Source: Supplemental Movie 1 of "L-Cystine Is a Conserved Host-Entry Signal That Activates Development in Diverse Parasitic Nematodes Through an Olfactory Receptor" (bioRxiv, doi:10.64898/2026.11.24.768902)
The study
The authors look for host chemicals and receptors that control feeding and development in arrested infective larvae of the human parasite Strongyloides stercoralis. They express a candidate nematode G protein-coupled receptor, Ss-OR1, in cultured Sf9 insect cells (Spodoptera frugiperda) using baculovirus and add test compounds.

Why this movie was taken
It is one of three movies (S1–S3) cited for the calcium assay. Sf9 cells are loaded with Fluo-4 AM (green, brighter when cytosolic calcium rises) and filmed live by confocal microscopy. Single panel, one image per second for about 3 min; the compound is added 10–12 s after imaging begins. The file has no detailed caption or label, so the condition is unsure: the cells may express Ss-OR1 or the control protein human P450 oxidoreductase, and the compound may be L-cystine or D-cystine (normally 200 µM). No scale bar or printed clock.

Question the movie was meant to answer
Does the calcium signal of the cells change after the compound is added, and if so when, in which cells and for how long?

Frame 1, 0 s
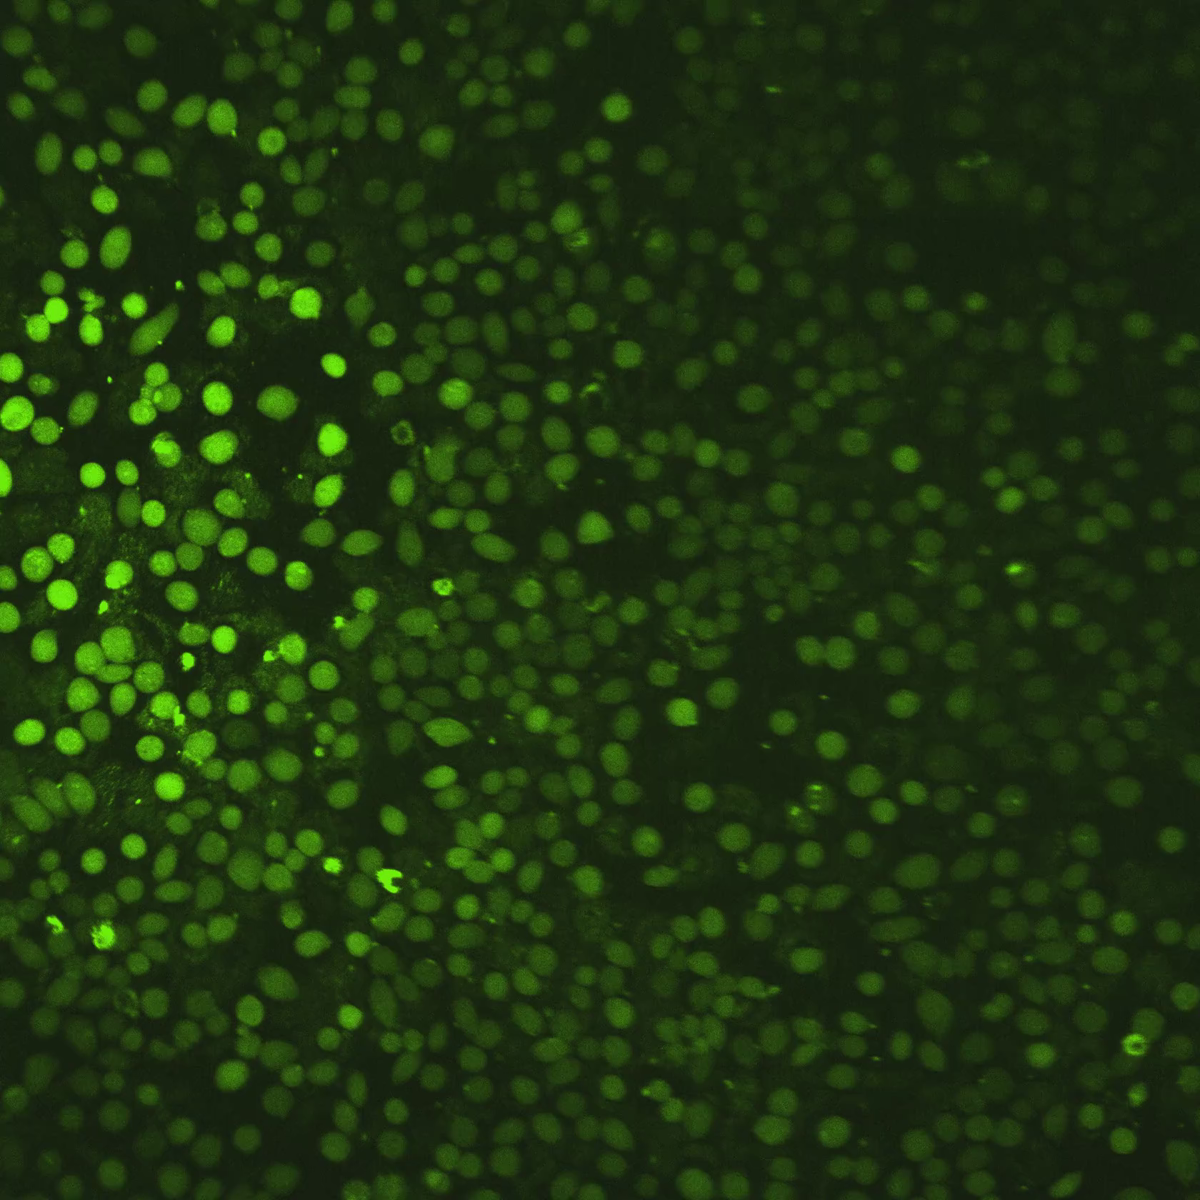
These Sf9 cells, an insect line derived from moth ovary, serve as living test chambers for one foreign protein delivered by baculovirus: either the worm receptor Ss-OR1 or the control enzyme, and the file does not say which. Their esterases trap Fluo-4 inside, so each cell reports its own free calcium. A resting cell keeps cytosolic calcium near 100 nM by pumping it into the ER and out across the plasma membrane. If Ss-OR1 binds the compound and couples to the cell's own Gq, phospholipase C should make IP3, the ER should release calcium, and Fluo-4 should brighten within seconds, perhaps prolonged by entry from the medium. Control cells should lack that receptor-driven step.

The compound has not yet been added, so this is the baseline. Most cells are intact, round or spindle-shaped, and filled with dim, fairly even Fluo-4 signal, consistent with resting calcium. Cells on one side of the field are brighter, and neighbours also differ; because Fluo-4 is not ratiometric, uneven dye loading, focus or illumination could explain this as well as calcium. The few intensely bright, ragged bodies are probably dying cells or fragments, perhaps from infection. Each cell must therefore be judged against its own starting level.

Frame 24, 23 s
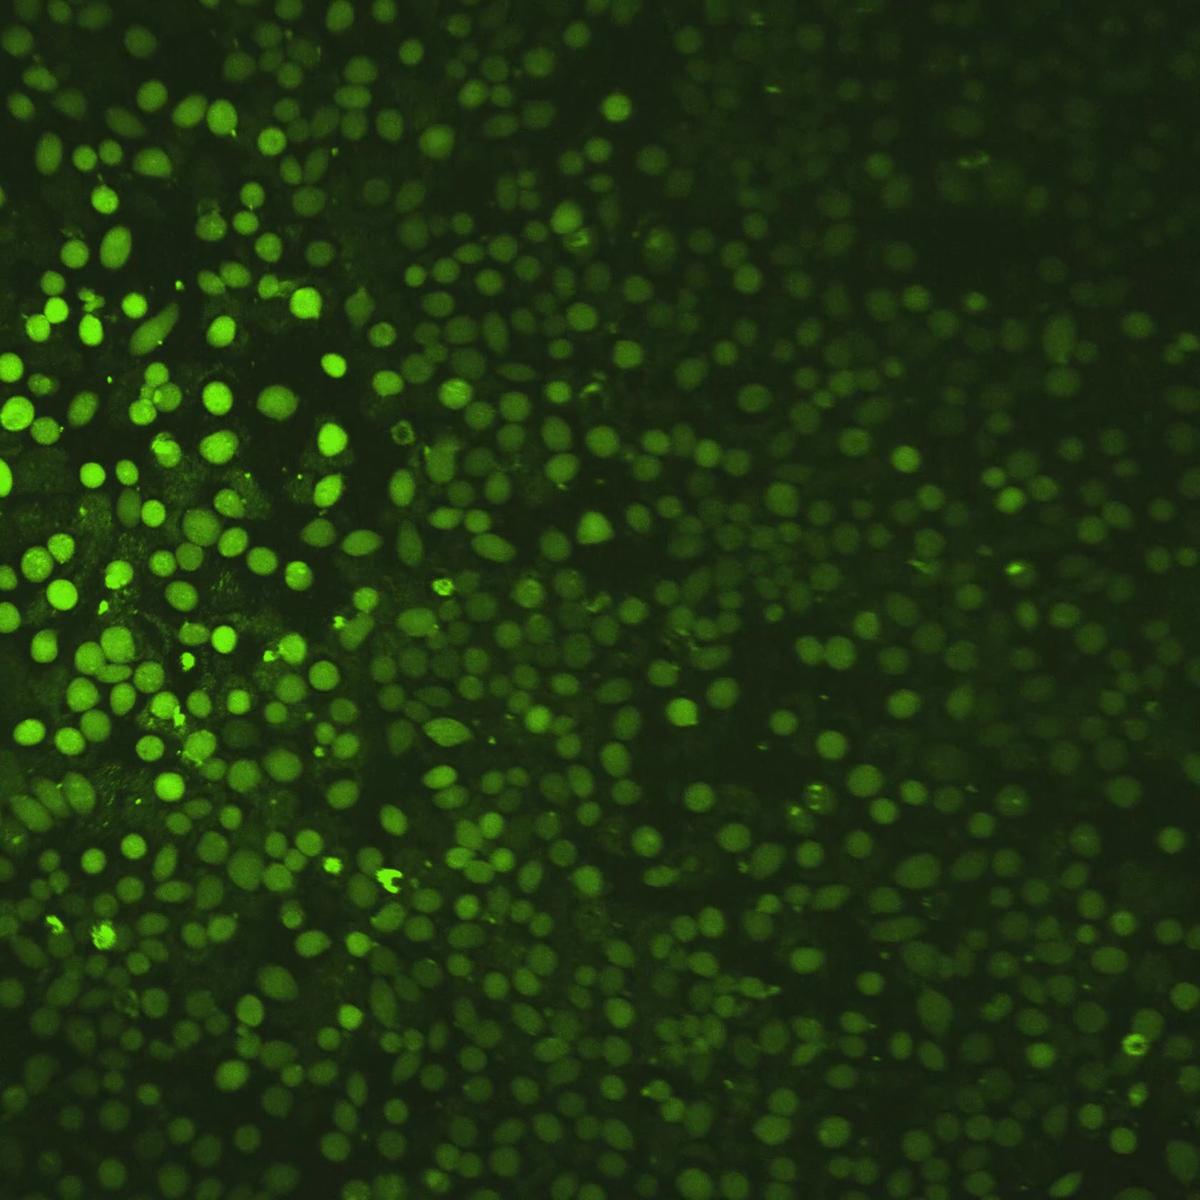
Nearly all the Sf9 cells are still holding cytosolic calcium near their starting level, although the compound should have been added about 11-13 s earlier. The typical cell's Fluo-4 brightness is unchanged, with no shared flash and no wave passing between neighbours. A few widely separated cells are the exception: about 14 of roughly 800 are already more than 10% above baseline, two of them by about a quarter, and their rise starts at or just after the expected addition. The cells keep their place and shape, so the addition caused no obvious osmotic or mechanical response of the whole layer.

Those few early risers could be the first responders, cells disturbed by the addition, or cells drifting on their own; the baseline lasts only about 10 s and video compression has smoothed it, so earlier drift could have been missed. For the silent majority, the compound may still be diffusing, and IP3 must build up enough to open the ER release channels, a lag that in other cells lasts from seconds to tens of seconds. Control cells, or an inactive compound, would look much the same at this point. Most bright cells have stayed bright and dim ones dim, which favours uneven dye loading or illumination as the source of the baseline differences.

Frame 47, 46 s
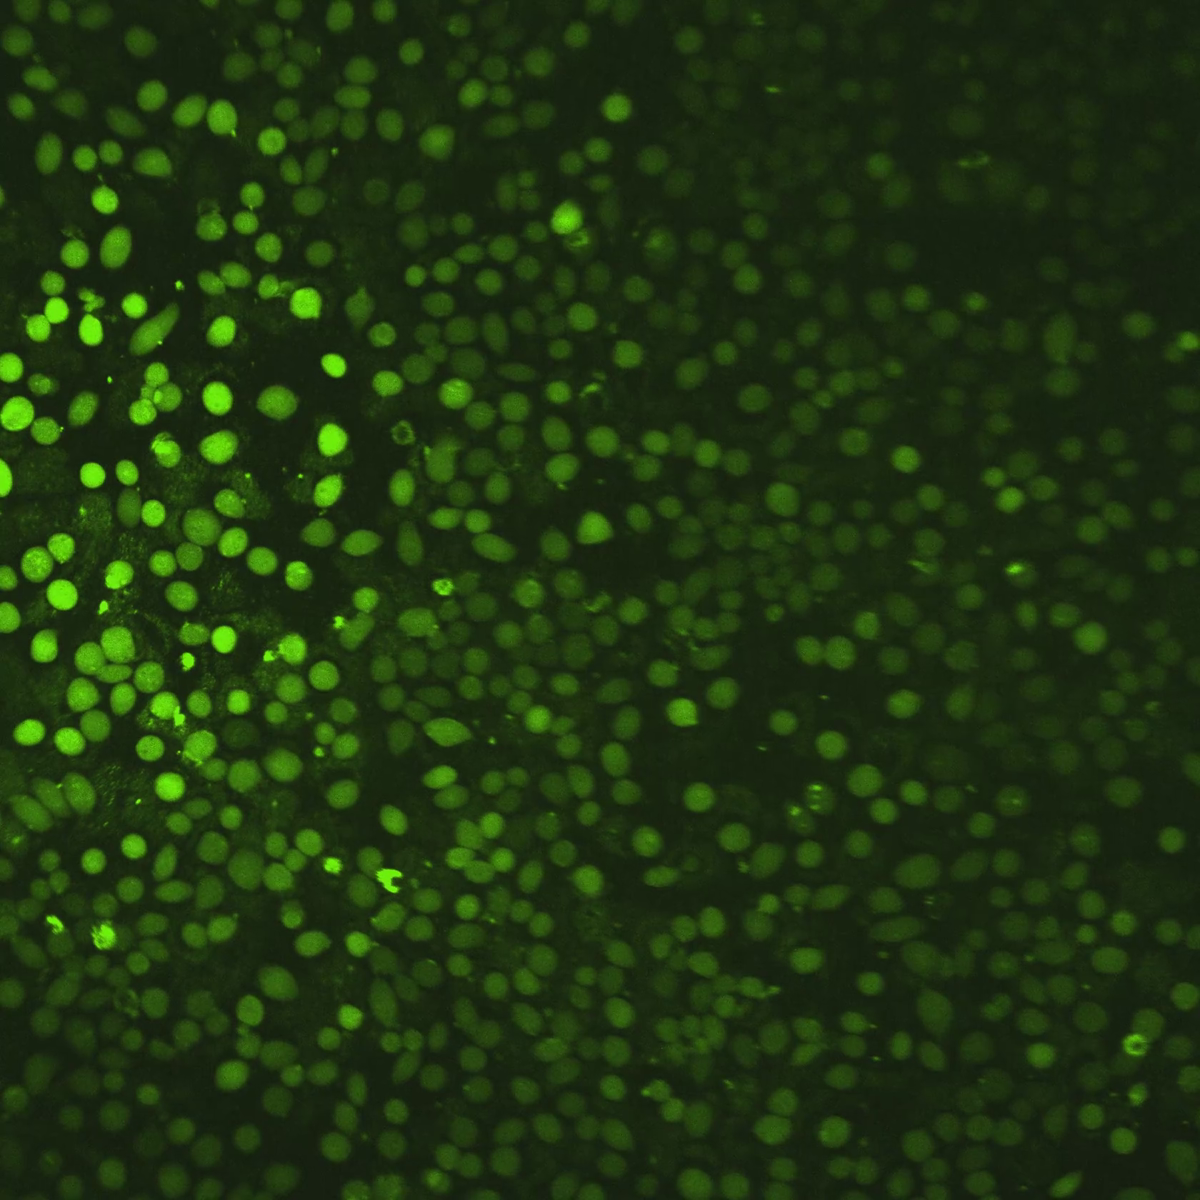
A few scattered Sf9 cells are now losing their resting calcium balance, while nearly all the others keep theirs. The most obvious lies just beyond the brighter group: its Fluo-4 signal starts up at about 22-25 s, some 10-13 s after the expected addition, and has almost doubled by 46 s. A second, on the dimmer side of the field, climbs faster, to about 2.5 times baseline at 44 s. Two more are about 50% up, and many others show small rises of 10-20%. Such rises mean that calcium is entering the cytosol faster than the pumps remove it, whether from the ER or from the medium. The cells beside the two strongest risers do not follow, so no signal is spreading between them.

Baculovirus expression varies from cell to cell, so these could be rare, strongly expressing responders. Spontaneous release, or leaky membranes in cells damaged by infection, would explain them too, and so few cells cannot separate these. For the rest of the population, diffusion and IP3 build-up are becoming weaker explanations for the silence about 35 s after addition, though a slow response is not ruled out.

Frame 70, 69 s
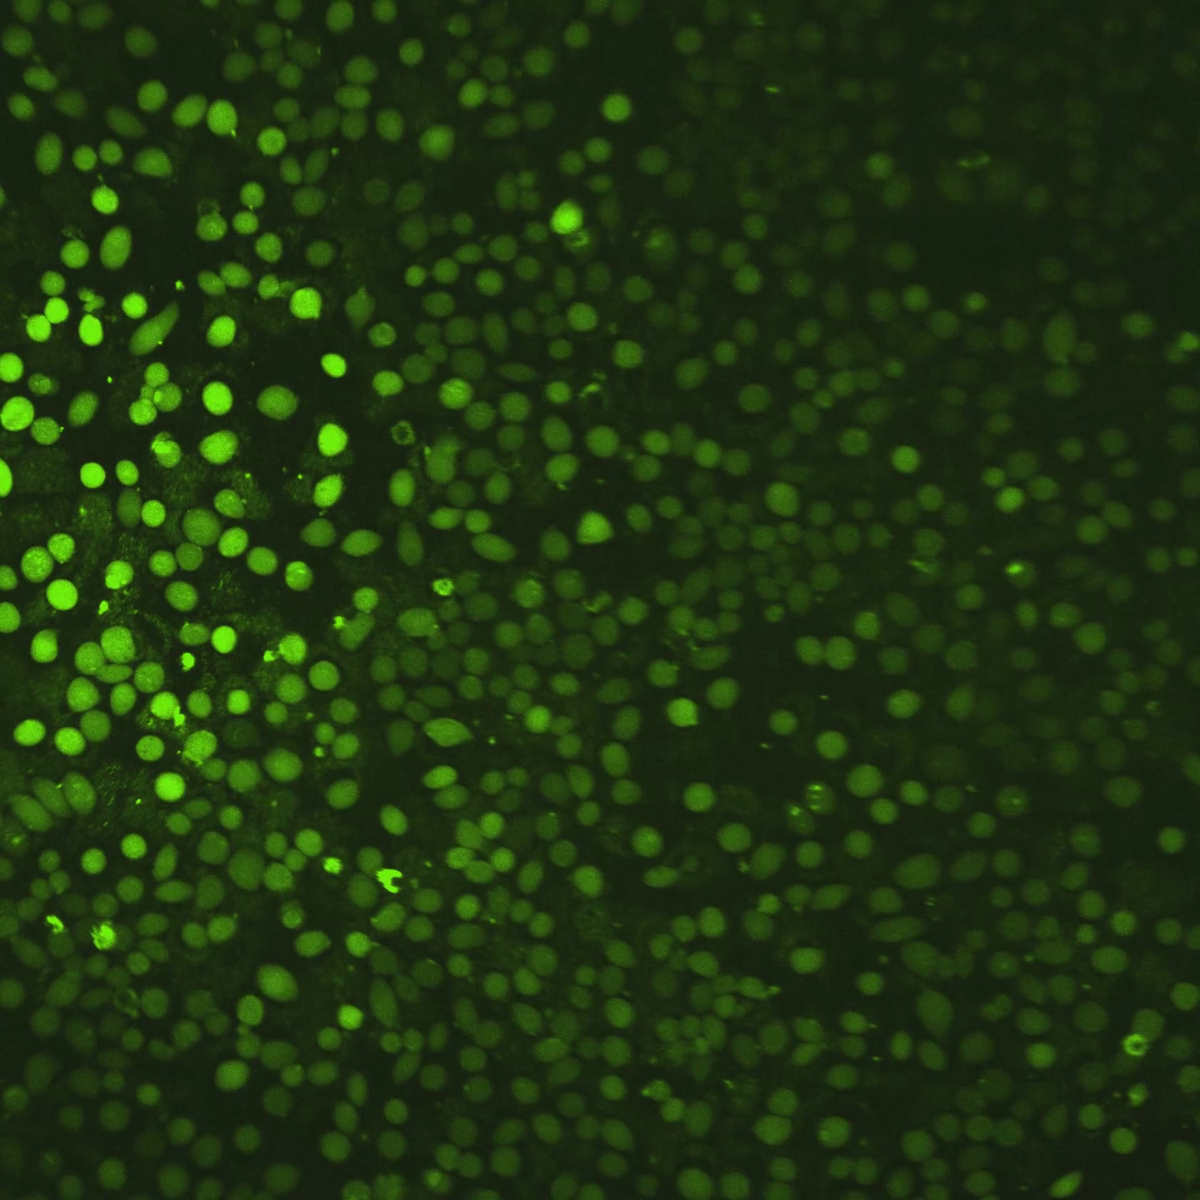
More single Sf9 cells are raising their cytosolic calcium one by one, while the bulk of the population keeps its balance almost a minute after the expected addition. The clearest new one is a large oval cell in the lower part of the brighter region, dim at 46 s, whose Fluo-4 signal climbs from about 54-58 s to about 1.6 times baseline at 69 s. Its whole body brightens with little change in shape, and the surrounding cells stay level, which argues against a focus or illumination shift. About 8 of roughly 800 cells are now at least 30% above baseline. The fast riser on the dimmer side is already recovering, down from 2.5 to about 1.8 times baseline, so its pumps are catching up; the first riser is still climbing slowly.

A rise and fall within tens of seconds is what a burst of store release would give, whereas the held rises look more like steady entry or slowed removal; two different processes may be at work. A strong shared stimulus should recruit many cells within a narrower window, so scattered, staggered onsets fit spontaneous release or infection-weakened membranes better. Rare, slow responders with different expression levels remain possible. A fast, population-wide Gq response is now unlikely in this dish, which would suit a control or an inactive compound but does not identify either.

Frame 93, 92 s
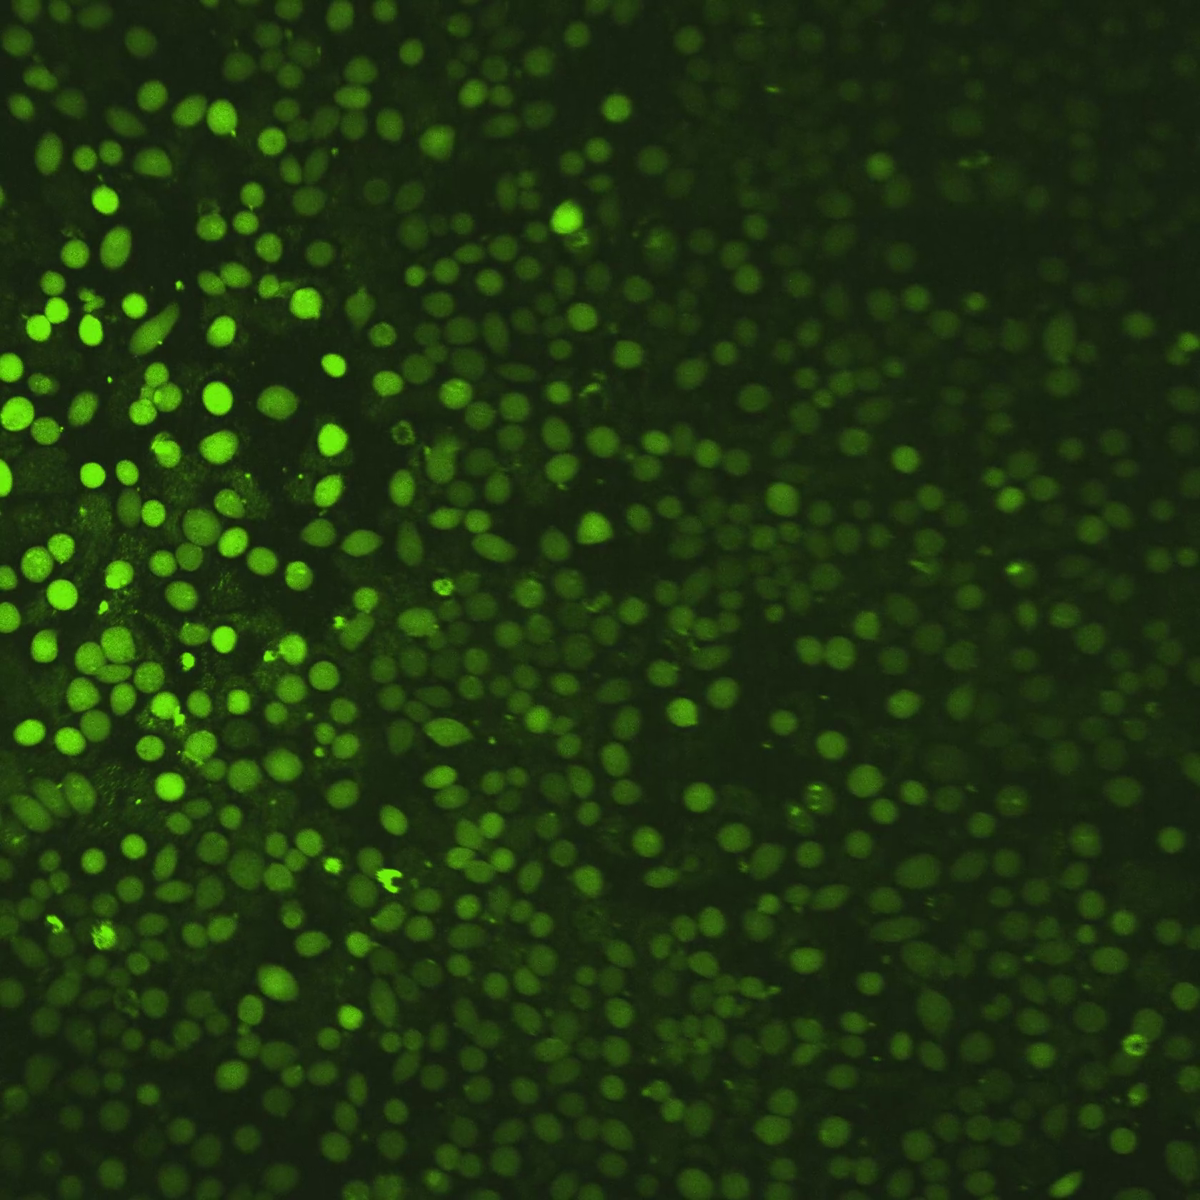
The scattered calcium rises are becoming more numerous, yet most Sf9 cells remain at rest about 80 s after the expected addition. About 15 of roughly 800 cells are now at least 30% above baseline, up from 8. The large oval cell goes on from about 1.6 to 1.9 times its baseline without a peak, and a cell at the upper edge of the brighter group has started up since about 70 s. By contrast, the fast riser on the dimmer side has fallen to about 1.3 times baseline, some 50 s after its peak. The oval cell's immediate neighbours stay level or dim by a few percent, perhaps from bleaching.

The recovering cell shows that at least one cell's pumps can clear a large load within a minute. IP3-driven release in other cells usually peaks within seconds and then falls in this way. The slow, unreversed climb of the oval cell fits better with calcium leaking in, or with weakening pumps, although store-operated entry could also sustain it. It keeps its smooth outline and its dye, so its membrane has not ruptured; any leak must be small. Cells that each follow their own course point to differences between cells rather than to one strong shared signal.

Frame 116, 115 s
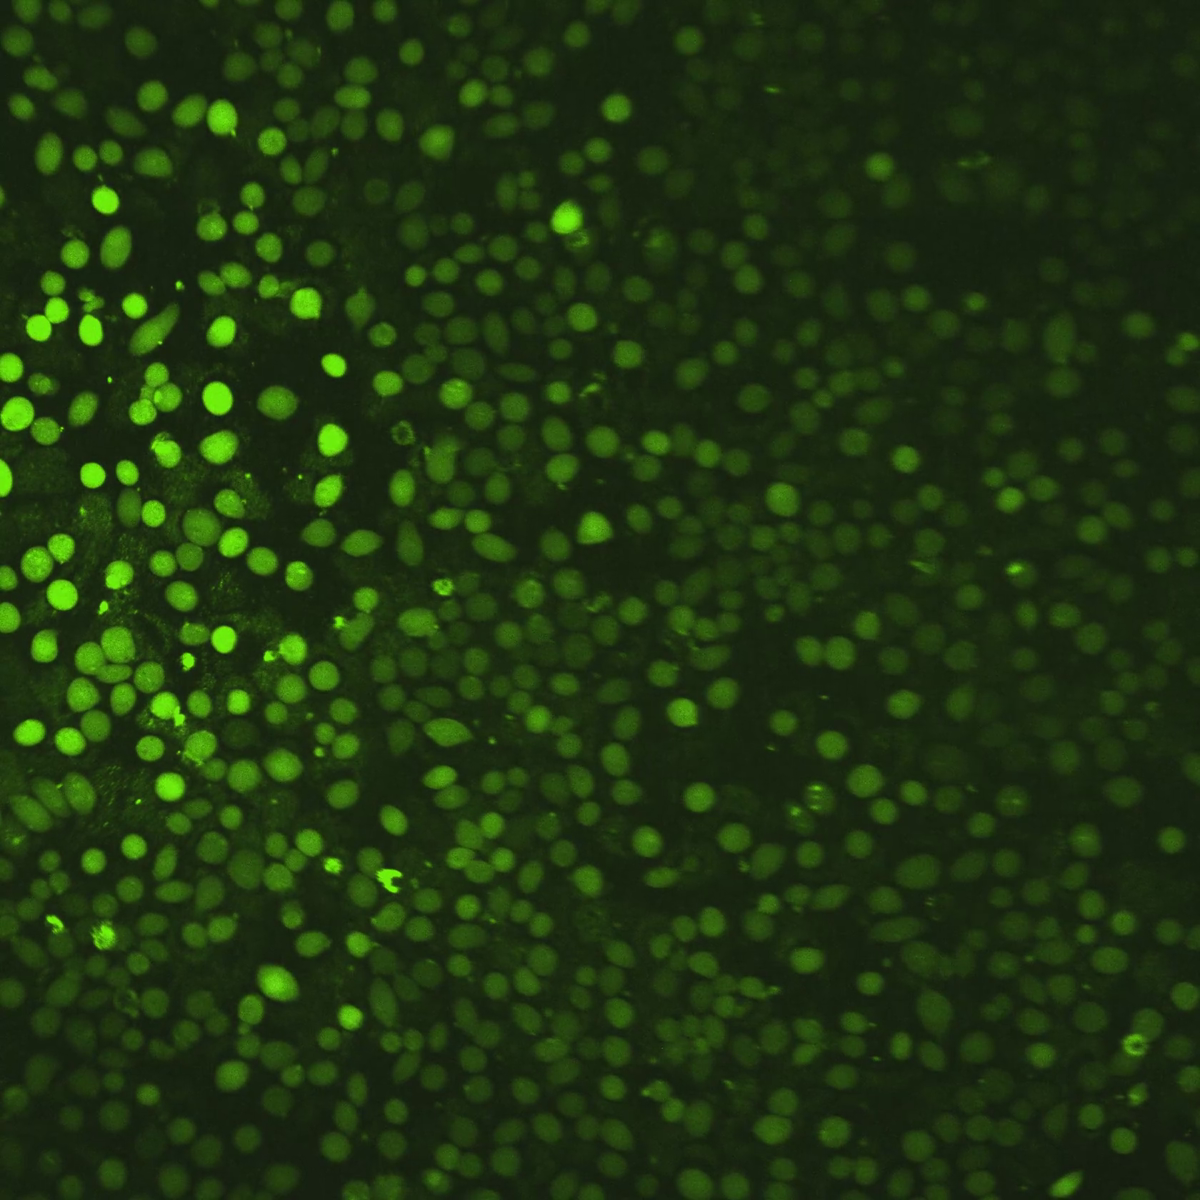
Single Sf9 cells keep drifting out of calcium balance, while the typical cell holds its level more than 100 s after the expected addition. About 24 of roughly 800 cells are now at least 30% above baseline, spread over the field with no front or cluster. The large oval cell climbs from about 1.9 to 2.5 times its baseline between 92 and 115 s, steepening toward the end, so its rise has lasted about a minute. The cell at the upper edge of the brighter group has reached about 1.4 times baseline. The first riser stopped climbing near 100 s at about 2.4 times baseline, so entry and removal there may have come into balance.

The middle of the oval cell is now clearly brighter than its rim. That may be the nucleus, which calcium reaches through the nuclear pores and where Fluo-4 often looks brighter, or simply the thickest part of the cell; without a nuclear marker these cannot be separated. The cell keeps its size, smooth outline and dye, so it is neither swelling nor rupturing. Sustained entry outpacing the pumps remains the likeliest cause, though the route is unknown. Nearby cells are level or slightly dimmer. The slow recruitment of a small minority is not the concerted response expected of a well-expressed receptor, but it cannot distinguish control cells from an inactive compound.

